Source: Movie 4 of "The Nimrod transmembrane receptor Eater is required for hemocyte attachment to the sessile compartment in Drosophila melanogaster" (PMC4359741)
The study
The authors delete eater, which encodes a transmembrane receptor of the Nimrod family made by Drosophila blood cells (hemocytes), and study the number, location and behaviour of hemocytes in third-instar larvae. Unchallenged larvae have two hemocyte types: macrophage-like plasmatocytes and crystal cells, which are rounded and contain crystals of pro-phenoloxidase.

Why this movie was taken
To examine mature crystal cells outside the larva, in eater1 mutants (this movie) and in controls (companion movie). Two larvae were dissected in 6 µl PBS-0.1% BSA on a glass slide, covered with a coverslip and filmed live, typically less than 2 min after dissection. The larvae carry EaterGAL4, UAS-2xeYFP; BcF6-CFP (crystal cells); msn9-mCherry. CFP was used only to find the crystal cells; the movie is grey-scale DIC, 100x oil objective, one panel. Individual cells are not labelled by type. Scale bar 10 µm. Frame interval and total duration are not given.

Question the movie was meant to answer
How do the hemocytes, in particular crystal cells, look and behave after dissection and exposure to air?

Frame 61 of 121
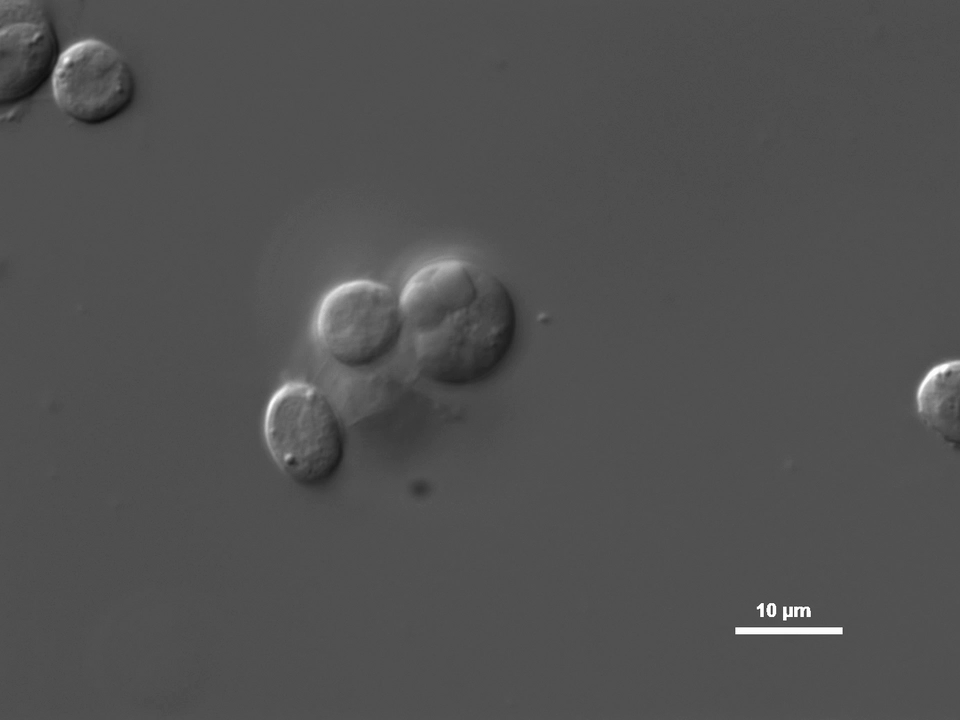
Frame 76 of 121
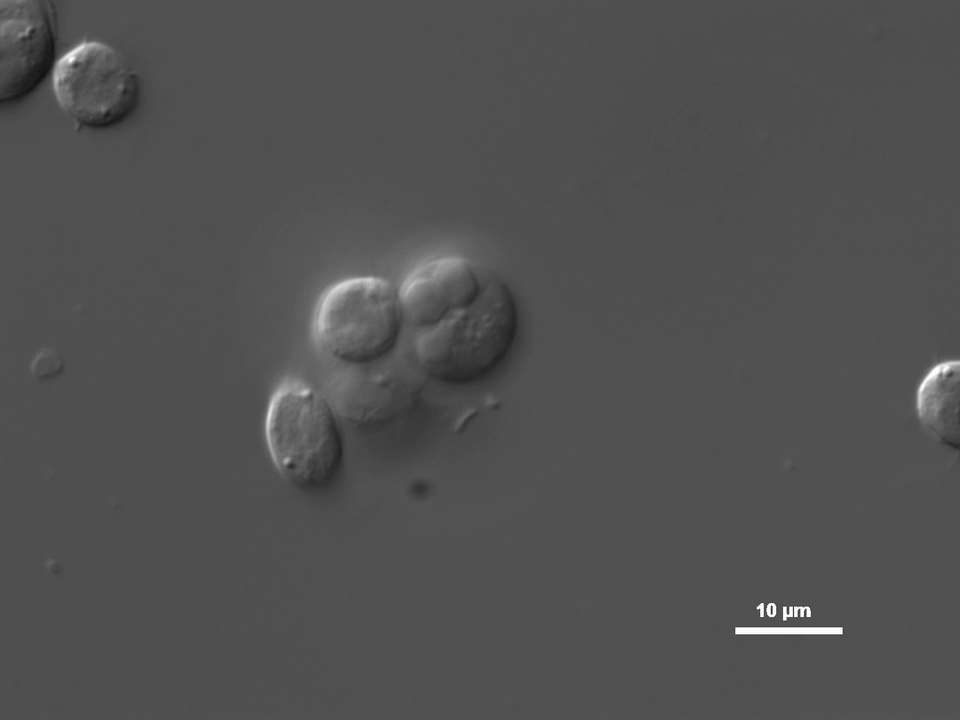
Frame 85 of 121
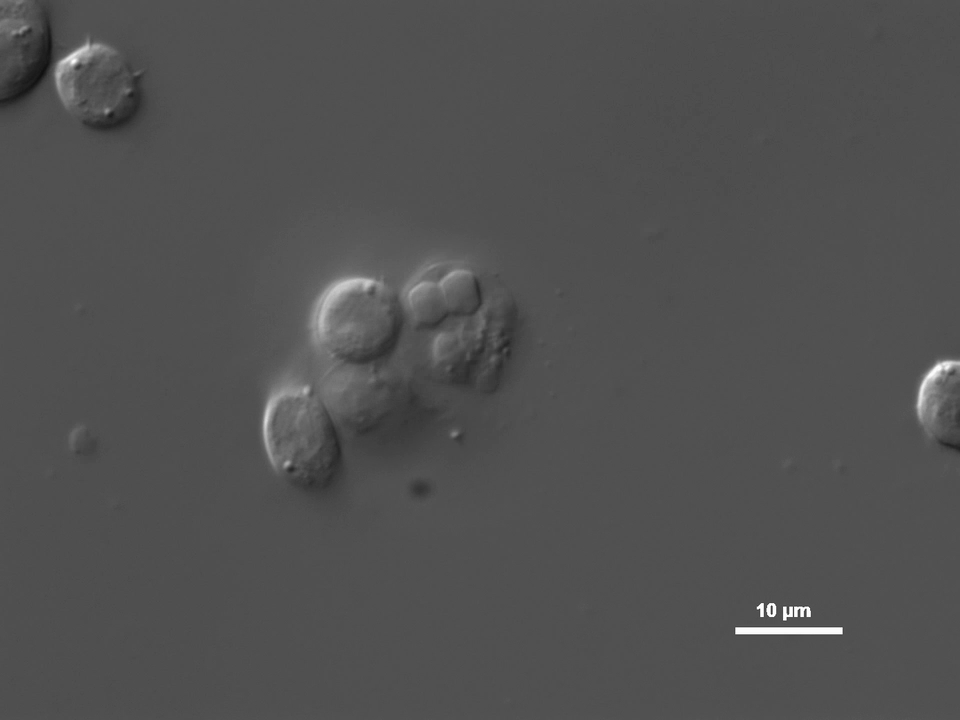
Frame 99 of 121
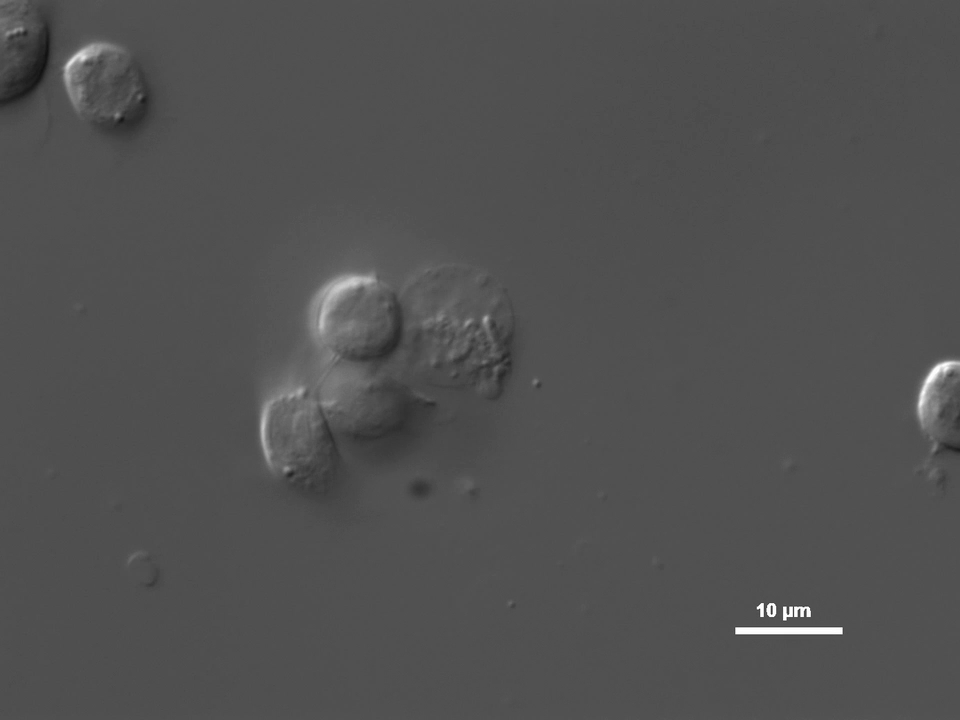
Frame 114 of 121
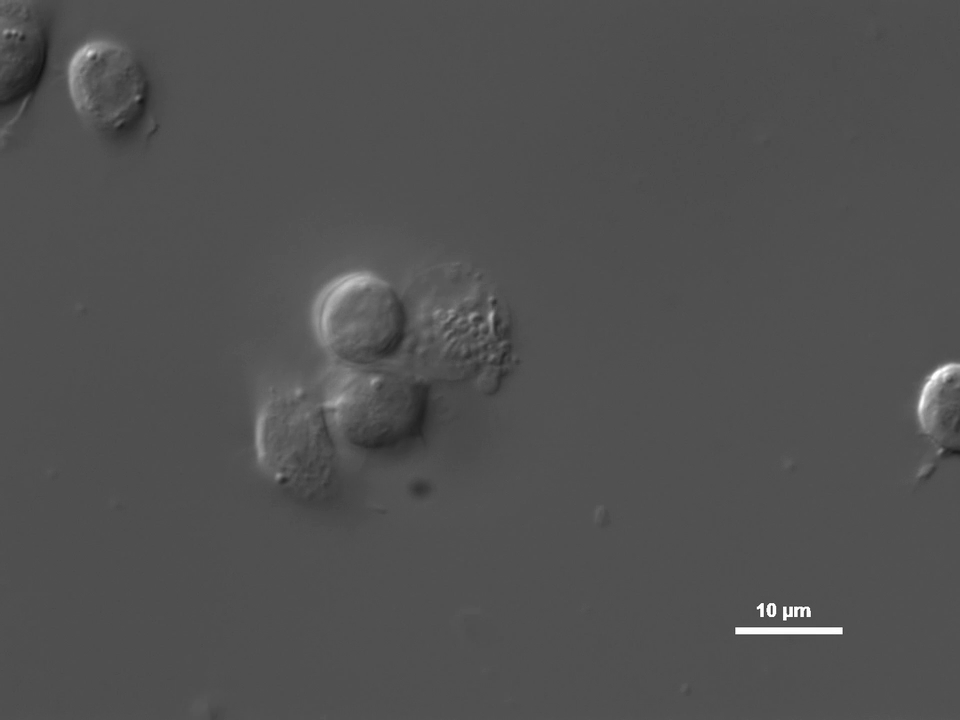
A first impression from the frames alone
Crystals empty out from within and leave closed rings of near-original size before vanishing. Frames show: the two upper blocks are solid with hard corners in 83-86. By frame 90 they are pale closed outlines of similar size with flat interiors, by 93 the outer one is a partial arc, and by 97 both are gone. Inference: a crystal dissolving from its surface should shrink inward, but here relief is lost across the whole body and a skin outlasts it. Candidates are a limiting membrane or protein coat around each crystal, a less soluble outer layer (for example activated or cross-linked enzyme), or a crystal that turns into a liquid-like or gel body before dispersing. A skin would affect how fast pro-phenoloxidase is released. The notes mention a residual skin only in passing. Focus drift could soften edges, but it would not readily turn both neighbouring blocks into rings while granules beside them stay crisp.

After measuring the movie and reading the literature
Dissolving blood-cell crystals leave brief, uneven rims
In one burst fly crystal cell, two enzyme crystals faded without getting narrower and by eye left thin outlines for a few frames, but measurement shows mostly one-sided rims, and neither crystal in the one control cell did this.

The tests that would settle this, a z-stack, labelled PPO2 and membrane, and electron microscopy just after rupture, cannot be run on these files, and the closed-ring claim did not survive measurement. What remains is narrower.

Crystal cells store pro-phenoloxidase as crystals that dissolve when the cell bursts. In the single eater1 cell that ruptures early in this movie, the two upper blocks are solid and faceted until frame 87, look like thin rounded outlines at 89-92, break into arcs at 93-95 and are gone by 97. A third block gives a faint outline by eye only.

Both measured crystals keep their width, about 42 to 40 pixels and 40 to 39 pixels, near 3.8 um, so they do not shrink inward in the image plane. Both first fade evenly, the core losing about a third by frame 88. Only then does a rim stand out. Across 54 choices of baseline, axis, width and position, the right crystal has a rim on its upper-left side in all 54 at frames 90-93, and the left on its lower-right side in all 54 at 91-93. A rim on both sides appears in 0 of 54 for the right at any tested frame, and for the left reliably only at frame 93 (93%), when little signal is left. DIC edge polarity reverses cleanly on one edge of each crystal; the right crystal's other edge is contaminated by granules and the left's barely reverses.

Focus and compression do not explain it: neighbouring cells stay sharp and the outlines are present in an apparent key frame. The effect is absent in the only comparison: 0 of 2 crystals in one control cell leave outlines; they recede and fade. Shape and orientation differ as well as genotype.

Cause is untested. A residual layer of less soluble enzyme or of moulded cytoplasm is my slight favourite, helped by published electron microscopy of a low-density interphase and ribosomal array around crystals. Plain dissolution that is uneven and mainly along the optical axis is almost as likely, and the one-sidedness favours it. A membrane is less likely because membrane markers do not coincide with PPO2 crystals.

The source paper mentions only rupture; Figs 4 and 5 do not show it. The nearest opened paper, PMC7023112, reports that crystals dissolve after rupture. New here is only constant-width fading with a brief uneven rim, in one cell. Bidla 2007 and Schmid 2019 were not reachable.

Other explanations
1. Plain dissolution, mainly from faces above and below the focal plane and faster on one side, leaving a wedge or edge remnant with no skin (about 35%). For: even early loss at constant width, one-sided rims. Against: near-complete thin outlines by eye.
2. Limiting membrane (about 10%). For: outlines round up. Against: mCD8 and FYVE markers do not coincide with crystal surfaces in PMC6646922; one-sided rim.
3. Crystal becomes a gel or liquid body (about 10%). For: rounding and even fading. Against: a simulated uniform body gives no edge reversal.
4. Focus drift or compression (under 5%). Against: a check.
5. In-plane inward shrinkage (under 5% here). Against: 42 to 40 px. It fits the two control crystals.

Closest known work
Nearest opened: PMC7023112 (review citing Schmid 2019): crystal cells rupture and PPO2 crystals then dissolve in the clot. Same event. Left as new: constant-width fading and a brief uneven rim, in one cell.
PMC11236712 (opened): PPO2 crystals assemble and disassemble inside live crystal cells; TEM of interphase and ribosomal array; only 16% of eater1 crystal cells hold crystals. Differs: not after lysis, no residual rim in passages read; its Video 4 not viewed.
PMC6646922 (opened): membrane markers do not coincide with crystals; ruptured cells stain better; no dissolution sequence.
PMC4006879 (opened): crystals are PPO2; release needs rupture and dissolution.
PMC4595066 (opened): PPO2 store; no dissolution morphology.
Bidla 2007 and Schmid 2019 were not found in the searches and not read.

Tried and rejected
Focus drift, dust and compression rejected. In-plane shrinkage rejected in the eater1 cell. First integration without background subtraction drifted and was replaced. A closed-shell claim was tested over 54 settings and dropped. Radial sectors in a check were contaminated by granules and the neighbour cell. Control values are unreliable before f88 on the right crystal and after f91 on the left, where signal is negligible or negative. Detrending assumes equal optical path at both ends, which granules beside the right crystal may violate. No genotype difference is claimed: one cell each, different crystal shapes. Frame interval unknown, so no rates.

